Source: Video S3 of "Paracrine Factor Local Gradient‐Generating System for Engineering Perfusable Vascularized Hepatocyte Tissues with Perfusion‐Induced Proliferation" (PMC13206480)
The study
The authors build liver-like tissue in a three-channel microfluidic device. Human umbilical vein endothelial cells (HUVECs) in one channel face a fibrin-collagen hydrogel; rat primary hepatocytes mixed with HUVECs are seeded in the opposite channel. A gelatin cryogel loaded with human lung fibroblasts, placed in a reservoir connected to the hepatocyte channel, supplies paracrine factors.

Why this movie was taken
It is one of two microbead tests (Videos S3 and S4). On day 5 after hepatocyte seeding, the sample was fixed and stained for CD31 (endothelial cells, red) and F-actin (phalloidin, apparently the cyan signal), so the cells are not alive. PBS with 1 µm fluorescent beads was then introduced at the HUVEC channel inlet and filmed with a fast camera on an inverted fluorescence microscope. Bead colour is not stated; the small yellowish dots are probably beads. Single panel; the hepatocyte tissue is probably the cyan band and the hydrogel the dark area. No clock, frame interval or scale bar is given.

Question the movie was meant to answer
Where do the beads go, if anywhere, relative to the CD31-stained structures and the hepatocyte tissue?

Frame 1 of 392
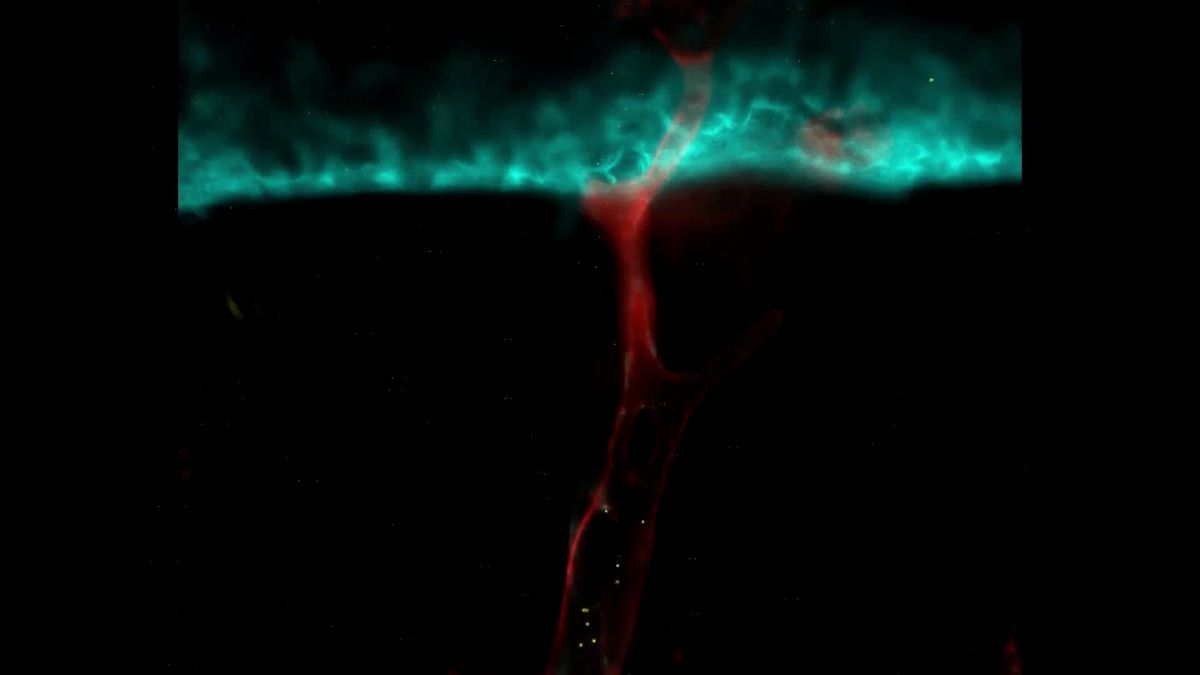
HUVECs have built a branching, vessel-like structure through the fibrin-collagen gel toward the hepatocyte tissue. Its CD31 staining is strongest along two edges with a darker core, as expected when an endothelial wall surrounds a lumen, though a single widefield view cannot prove an open tube. The wide part, presumably nearer the HUVEC channel, splits around a small gap, gives off a side branch and narrows to one trunk. That trunk flares at the tissue border, and a CD31-positive segment continues among the F-actin-rich cells, probably hepatocytes with actin-dense cortices.

In living liver, blood flows past hepatocytes through sinusoids, delivering oxygen and nutrients. In culture, fibroblast-secreted factors commonly support endothelial sprouting and lumen formation, the likely role of the cryogel here. Because these cells are fixed, they cannot crawl, contract or actively carry beads, so bead travel would depend on fluid flow, diffusion and continuous open space.

At this moment about eight probable beads lie within the wide segment, one against a wall, and none is evident in the narrow trunk. The beads have therefore probably entered the lumen, but passage into the tissue is unproven. A lone bright spot in the hepatocyte band, away from the vessel, could be a stray bead.

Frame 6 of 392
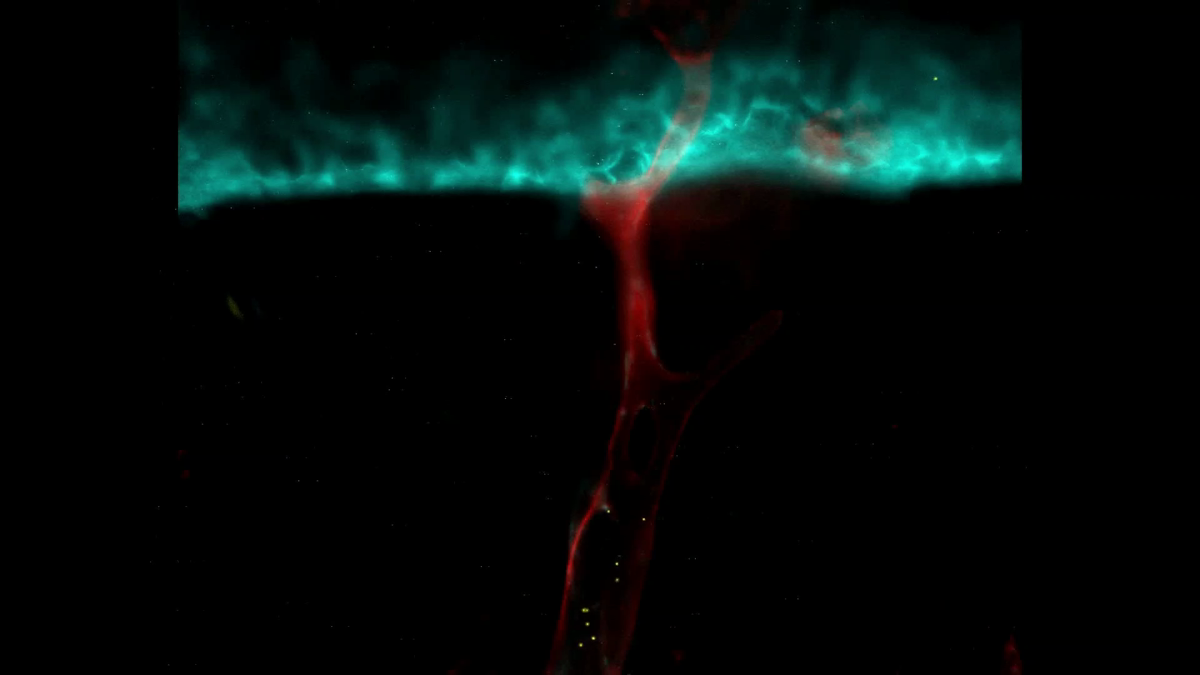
Fluid is probably drifting slowly through the lumen toward the hepatocyte tissue. Four beads spread along the wide segment shift a little way toward the trunk while the CD31-positive walls stay put, and a shared direction fits flow better than diffusion, which would scatter them. The bead beside the inward bulge of the endothelial wall instead slides sideways toward mid-lumen. It is therefore not firmly stuck, and may be following fluid deflected around the bulge.

The other beads, including the close pair, barely move. They may be adhered to the fixed endothelium or lie in slow fluid near a wall above or below the focal plane; this view cannot separate these.

The lone spot in the hepatocyte band also moves, roughly along the band, so it is probably a free bead in fluid within or over the tissue. Its route there was not seen, and no bead has yet visibly entered the narrow trunk, so a connection from vessel to tissue remains untested.

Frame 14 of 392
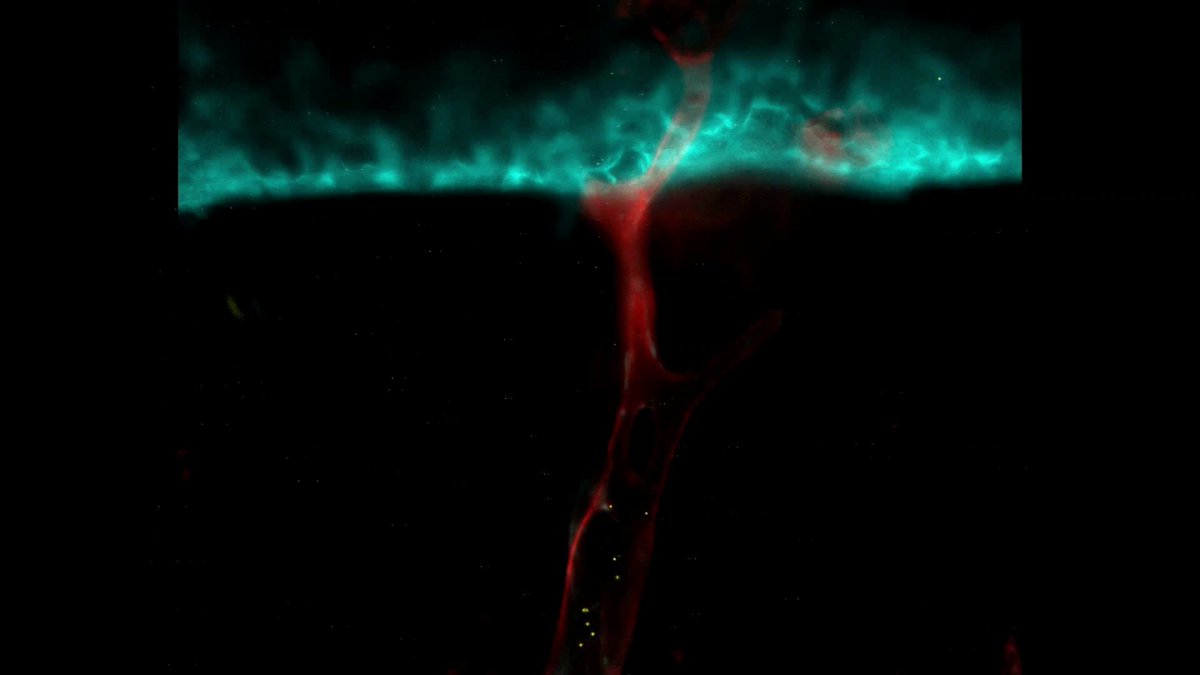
Slow flow toward the hepatocyte tissue is now the better-supported explanation, because five beads at different points across the wide segment have advanced toward the trunk again while the fixed CD31-positive walls stay still. The bead beside the endothelial bulge, which earlier slid sideways, now moves forward past its tip, supporting the idea that fluid was steering it around the bulge.

The beads advance unequally. One of the two central beads covers about half the distance of the other, which probably reflects different depths in the lumen, since fluid moves more slowly near a wall. The close pair and two neighbours have not moved even as a bead beside them drifts on. Adhesion to the fixed endothelium is therefore likelier, though very slow near-wall flow remains possible.

The bead in the hepatocyte band continues along the tissue by a similar distance, but its source is still unknown. No bead has reached the narrow trunk.

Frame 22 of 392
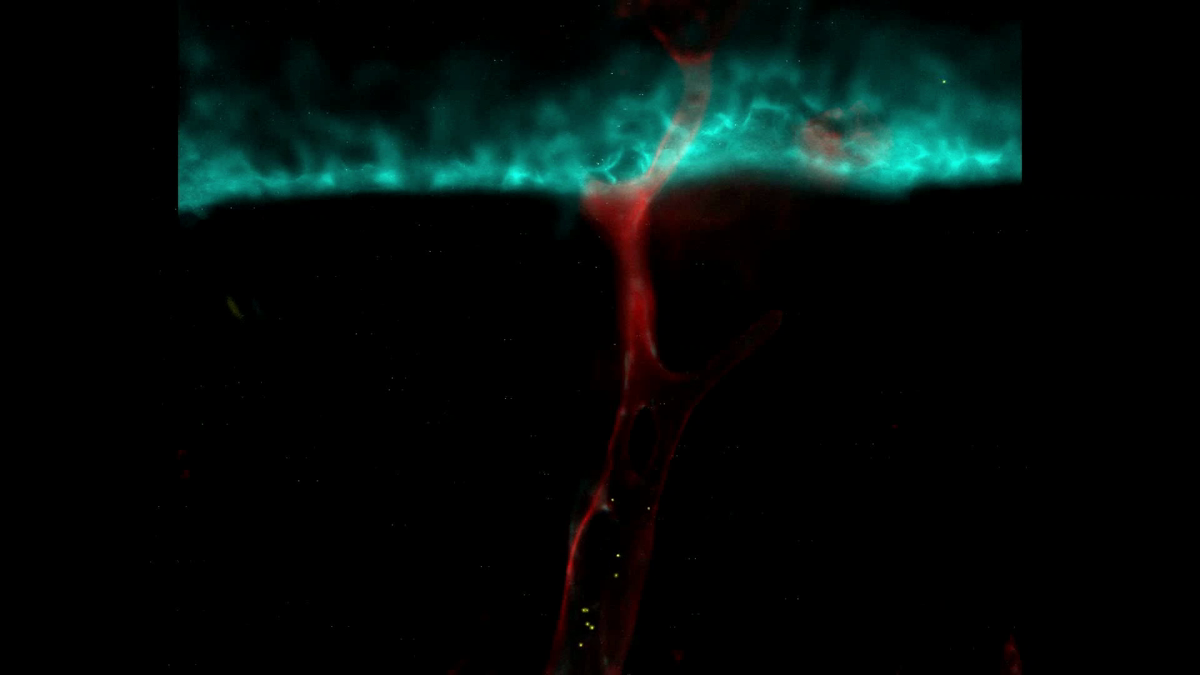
Slow flow still carries beads through the lumen toward the trunk, and Brownian motion now probably shows on top of it. The bead past the endothelial bulge and the one near the opposite wall move roughly parallel to the CD31-positive walls. The two central beads also advance, but shift sideways in opposite directions, one about as far sideways as forward. Small particles in slow fluid would be expected to wander like this, though uneven flow could also separate them.

The deepest moving bead, farthest from the tissue, comes up close beside a stationary neighbour, which does not shift. The close pair and one other bead also stay fixed. This strengthens the case for adhesion to the endothelium, although depth still cannot be judged.

The bead in the hepatocyte band drifts along the tissue, away from the CD31-positive segment and slightly toward the gel border. Its path reflects local fluid movement and does not show that it left the vessel. The trunk remains untested.

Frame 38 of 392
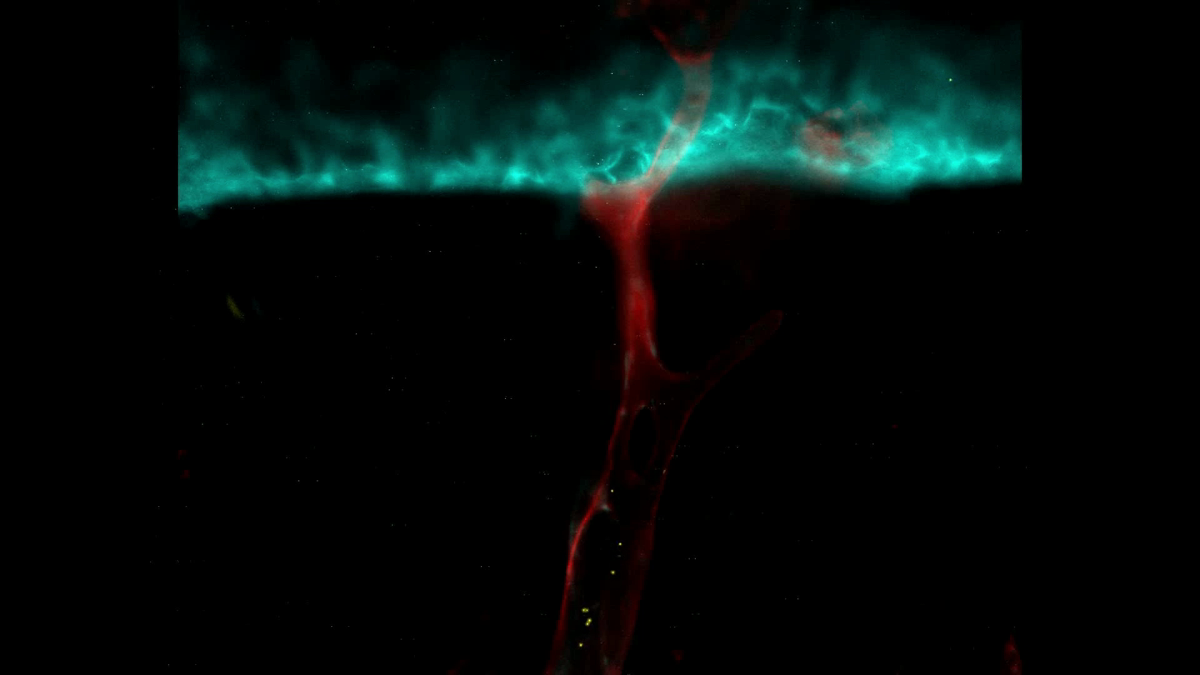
Flow is now carrying a bead into the narrower passage beside the gap. The bead near the wall opposite the bulge follows that CD31-positive wall into the limb on the side-branch side, covering more than three times the distance of any other bead and speeding up markedly near the end. Such acceleration along a curved wall fits fluid funnelled through a smaller cross-section, and is hard to explain by diffusion. This is good evidence that the limb's entrance is open. Whether the bead continues into the trunk or the side branch remains unseen.

The bead past the bulge and the leading central bead advance modestly, while the trailing central bead barely advances, probably because it lies in slower fluid near a wall. The deepest moving bead creeps across its stationary neighbour, their images merging on the way, and ends just on its tissue side without displacing it. Either the two lie at different depths or they touch; it is too close to the neighbour to say that it has passed freely.

The bead in the hepatocyte band keeps drifting along the tissue, away from the vessel segment.

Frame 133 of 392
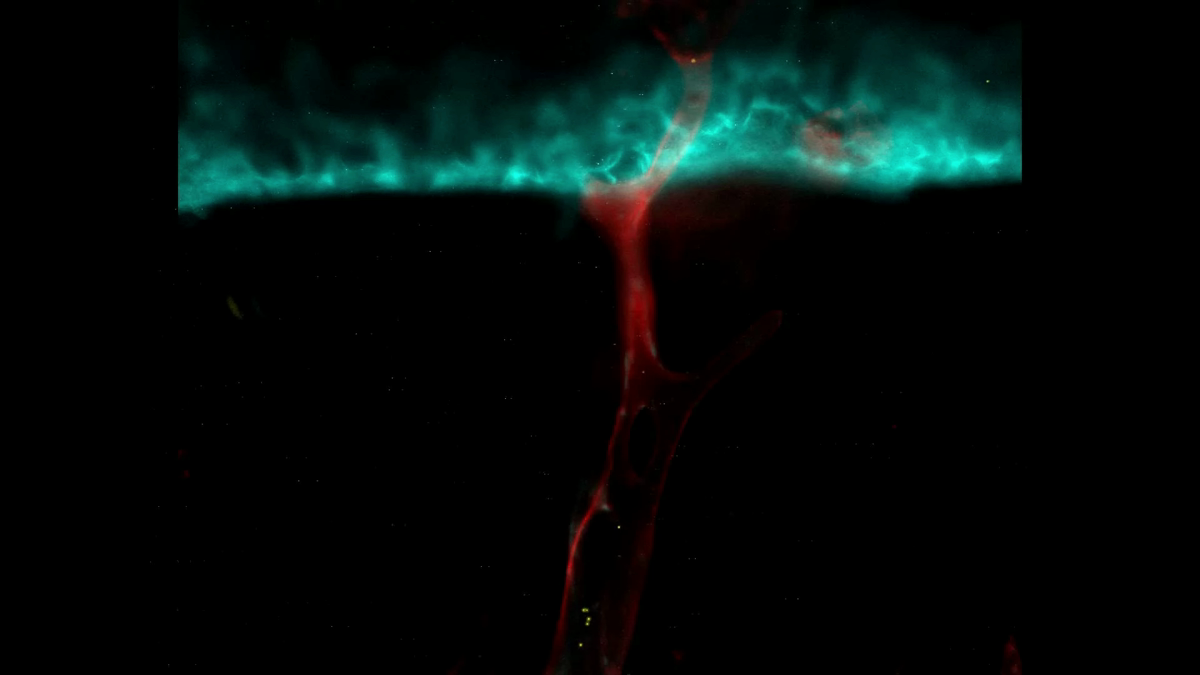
Fluid now runs from the wide segment through both limbs around the gap, up the trunk and into the CD31-positive segment within the hepatocyte tissue. The wall-side bead rounds the gap, enters the trunk by about frame 76 and dims, probably out of focus. A bead reappears at the flare near frame 95 and crosses the tissue border. It then runs along the tissue segment several times faster than it crossed the flare, reaching the far end by frame 112, where it stalls. No other bead had been seen entering the trunk, so this is most likely the same one, and trunk and tissue segment share one open lumen.

The bead past the bulge takes the limb on its own side, while the leading central one accelerates through the opposite limb. Both reach the trunk base. Both limbs are therefore open. None enters the side branch, perhaps a blind sprout with little throughflow.

The trailing central bead advances slowly. The deepest bead stops beside its stationary neighbour early on and stays there, so adhesion or trapping there is likely. The separate tissue bead keeps drifting away from the vessel.

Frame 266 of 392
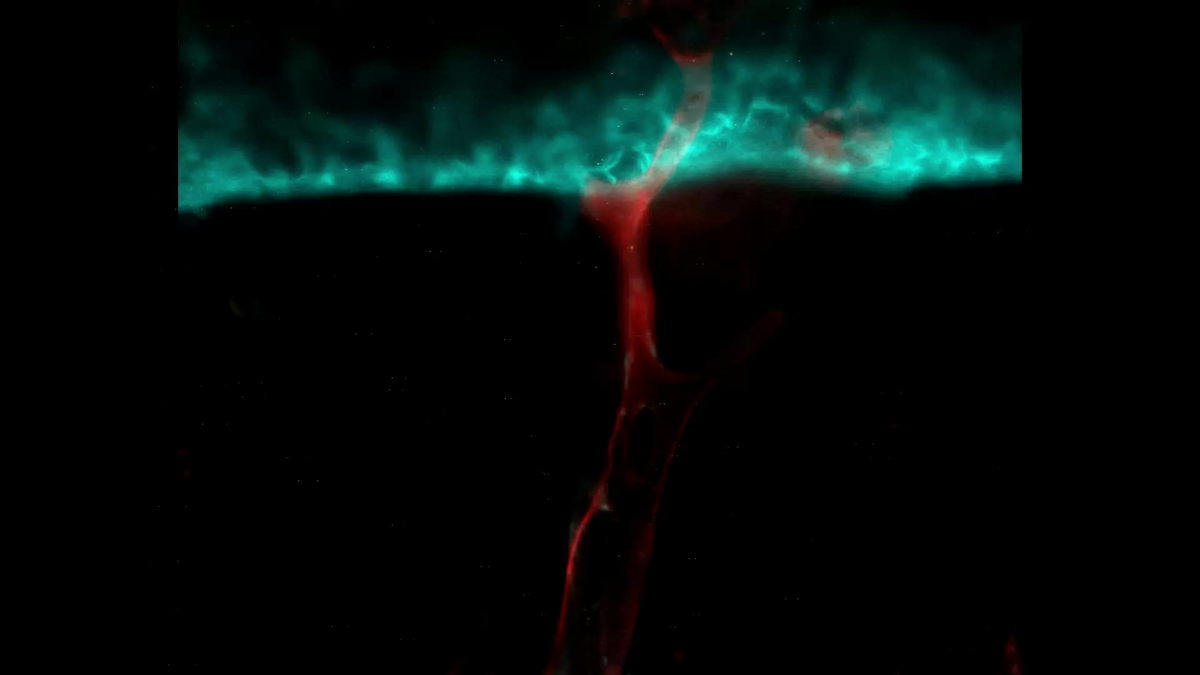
Fluid carries beads through the endothelial trunk, along its tissue segment and out among, or over, the hepatocytes. A bead, most likely the leading central one, reappears at the flare near frame 155 and rushes into the tissue segment. It emerges past the stalled bead by about frame 172 and drifts away into the F-actin-rich tissue. The bead that passed the bulge is followed up the trunk. It swings into the wide side of the flare, where flow is probably weak, then turns into the segment at frame 209. About ten frames later a bead, most likely this one, leaves the far end and drifts off along the tissue. Both slow sharply on leaving, as expected where a narrow lumen opens into a wider space. Depth within or above the tissue remains unknown.

The trailing central bead heads for the limb on the side-branch side and is lost from view. A bead, probably the same, appears at that limb's end near frame 204 and reaches the upper trunk. It climbs the trunk more slowly than the previous bead, so flow may be weakening.

The stationary group, the stalled bead and the separate tissue bead fade together from about frame 165, while the bead in the trunk continues smoothly and brightens. A focus or other imaging change is therefore likelier than detachment or a cut.

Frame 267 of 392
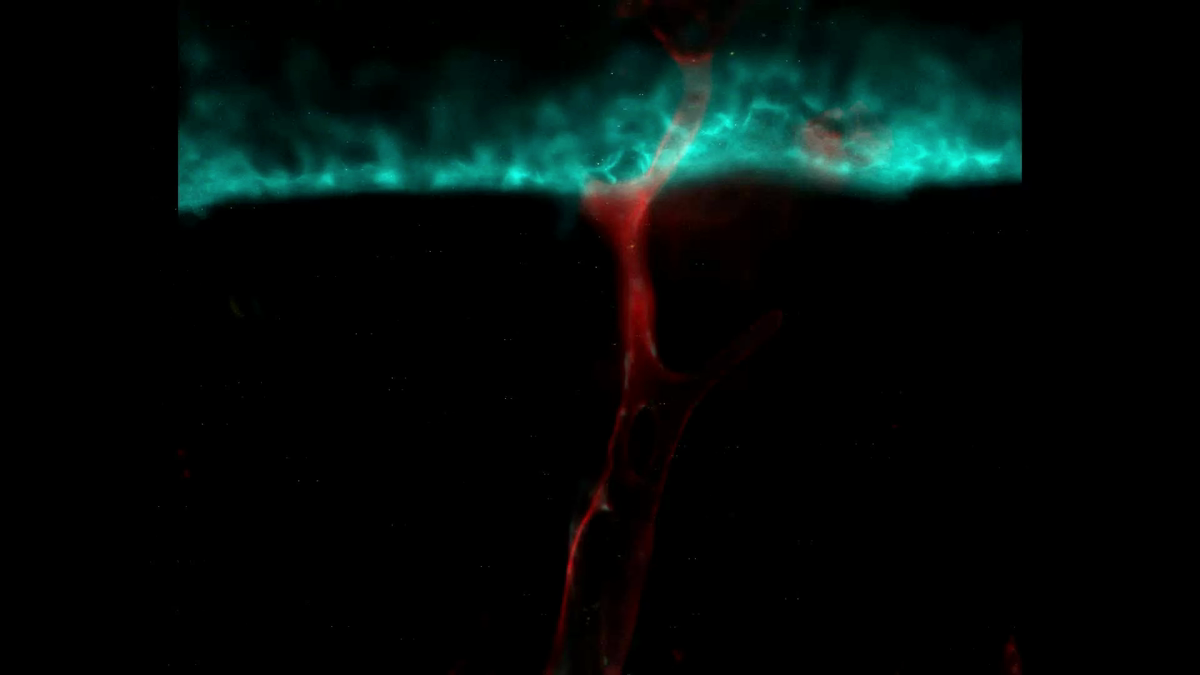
The system shows no clear change over this single frame. The fixed CD31-positive walls and the F-actin-rich hepatocyte band hold still, as expected. The bead in the upper trunk, just short of the tissue border, shifts by no more than about its own width. That is too little to separate slow flow from Brownian motion or flicker, and it does not show that flow has stopped. The two beads that have drifted beyond the far end of the CD31-positive segment also stay essentially in place, so whether they lie among the hepatocytes or in fluid over them is still open.

The specks scattered through the gel, many in evenly spaced pairs, keep their positions too. They are probably camera or overlay artefacts, so they should not be read as beads that leaked through the endothelium.

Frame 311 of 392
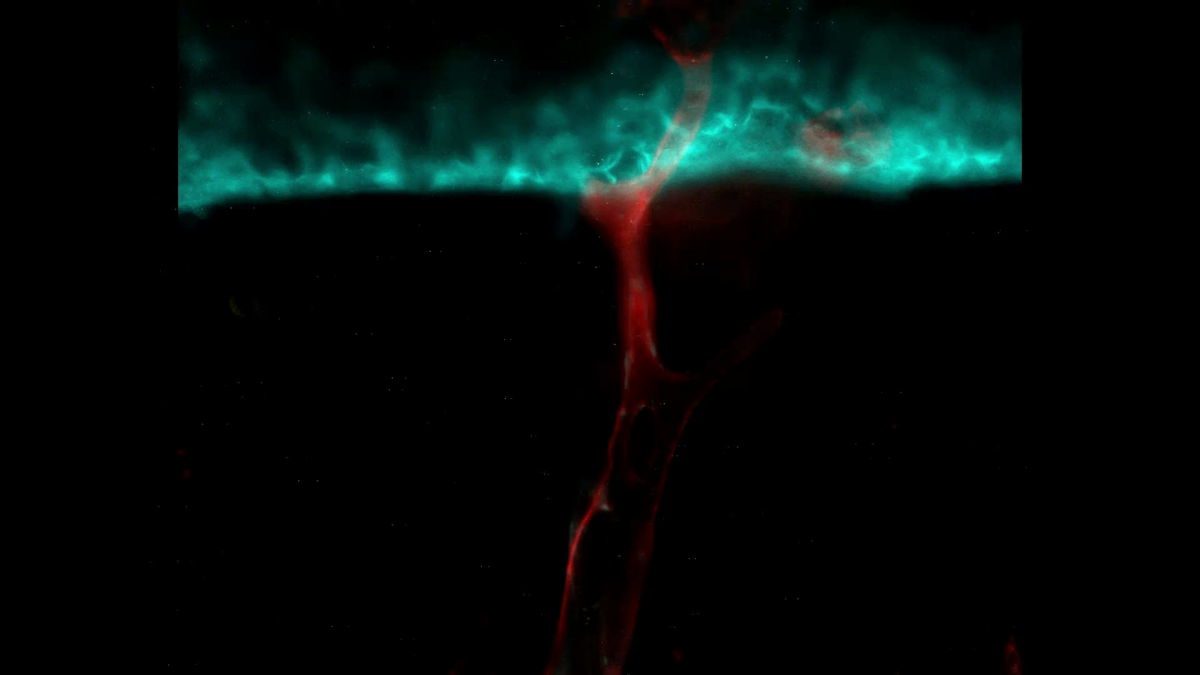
Slow flow persists in the trunk and beyond its outlet in the tissue. The trunk bead keeps moving toward the tissue border but slows markedly as it enters the flare. It covers in the whole interval roughly what it covered in eight frames lower in the trunk, and it is still visible in the flare at the end. Fluid should slow where a lumen widens, so the shape of the endothelium could explain much of this. A fall in driving pressure, or a position near the wall, could add to it. Its steady advance in one direction favours flow over diffusion.

The bead nearer the segment's far end drifts about one vessel width farther from the CD31-positive segment, along the hepatocyte band. The bead ahead of it moves the same way before becoming too faint to follow. Their shared direction, away from the outlet, supports fluid leaving the vessel and spreading through or over the tissue. The view still cannot tell whether they travel between hepatocytes or above them. No new bead follows into the trunk, which could reflect sparse supply and does not imply a blocked lumen.

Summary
HUVECs built a branching structure from the gel toward the hepatocyte tissue: a wide segment splits around a gap, rejoins as a narrow trunk, and meets a CD31-positive segment among F-actin-rich, probable hepatocytes. The sample is fixed, so beads report only fluid movement and open space. There is no clock, so times are frame numbers.

From frames 1 to 38, several beads advanced slowly and unequally toward the trunk while the walls and a few probably adhered beads stayed still. Beads sped up in the limbs around the gap, and one probably crossed the trunk and ran along the tissue segment to its far end (38–112), where it stalled. A second emerged there by frame 172 and a third by about 219; both drifted on into the tissue. A fourth climbed the trunk from about frame 230, lingered in the flare past 311, and a bead emerged at the far end near 370. The stationary beads faded at 165–186, but a moving bead was continuous across this, so a focus or other imaging change is likelier than a cut. Successive beads took longer to climb the trunk (about 20, 28, 45 and 80 frames), so flow probably weakened, though their paths also differed. The endothelium itself did not visibly change.

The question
The beads travel inside the CD31-lined lumen, through both limbs (38–133), up the trunk, along the tissue segment and out of its far end into the region of the hepatocyte tissue (from about 172). One bead was followed from the wide segment to the flare without a break. The final fast run was seen only in part for each bead, and the trunk passage of the first two has gaps, so identities there are likely, not certain. No convincing bead leaks into the gel, and none enters the side branch. This makes a perfusable connection very likely. In the companion Video S4, beads likewise fan outward from the tissue end of a vessel. The view lacks depth, so beads may travel over the hepatocytes as well as between them. The bead already in the tissue at frame 1 has no seen source, but drifts away from the vessel as the later ones do.

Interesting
1. The side branch received no beads although at least three passed near its mouth. It could be a blind sprout, or an open branch with little flow. Confidence is low because beads were few. Confocal sections and a small fluorescent dextran would distinguish these.

2. The vessel splits around a small gap and rejoins, and both limbs carry beads. The gap could be gel trapped between fused sprouts, or a pillar splitting one lumen, as in intussusceptive angiogenesis. In zebrafish, pillars can arise by sprout fusion even without blood flow (PMC10706262). The loop is fairly certain; its origin is a guess. Live imaging of labelled HUVECs from seeding to day 5 would show how it forms.

3. The tissue segment joins the trunk at a flare, and beads cross this junction, so it is open. The segment could be an invading sprout, or HUVECs seeded with the hepatocytes that joined a sprout from the gel; a separate CD31-positive patch nearby fits the second idea. Confidence in its origin is low because both sources carry CD31. Differently labelled HUVECs in the two channels would reveal whether the junction is mixed.

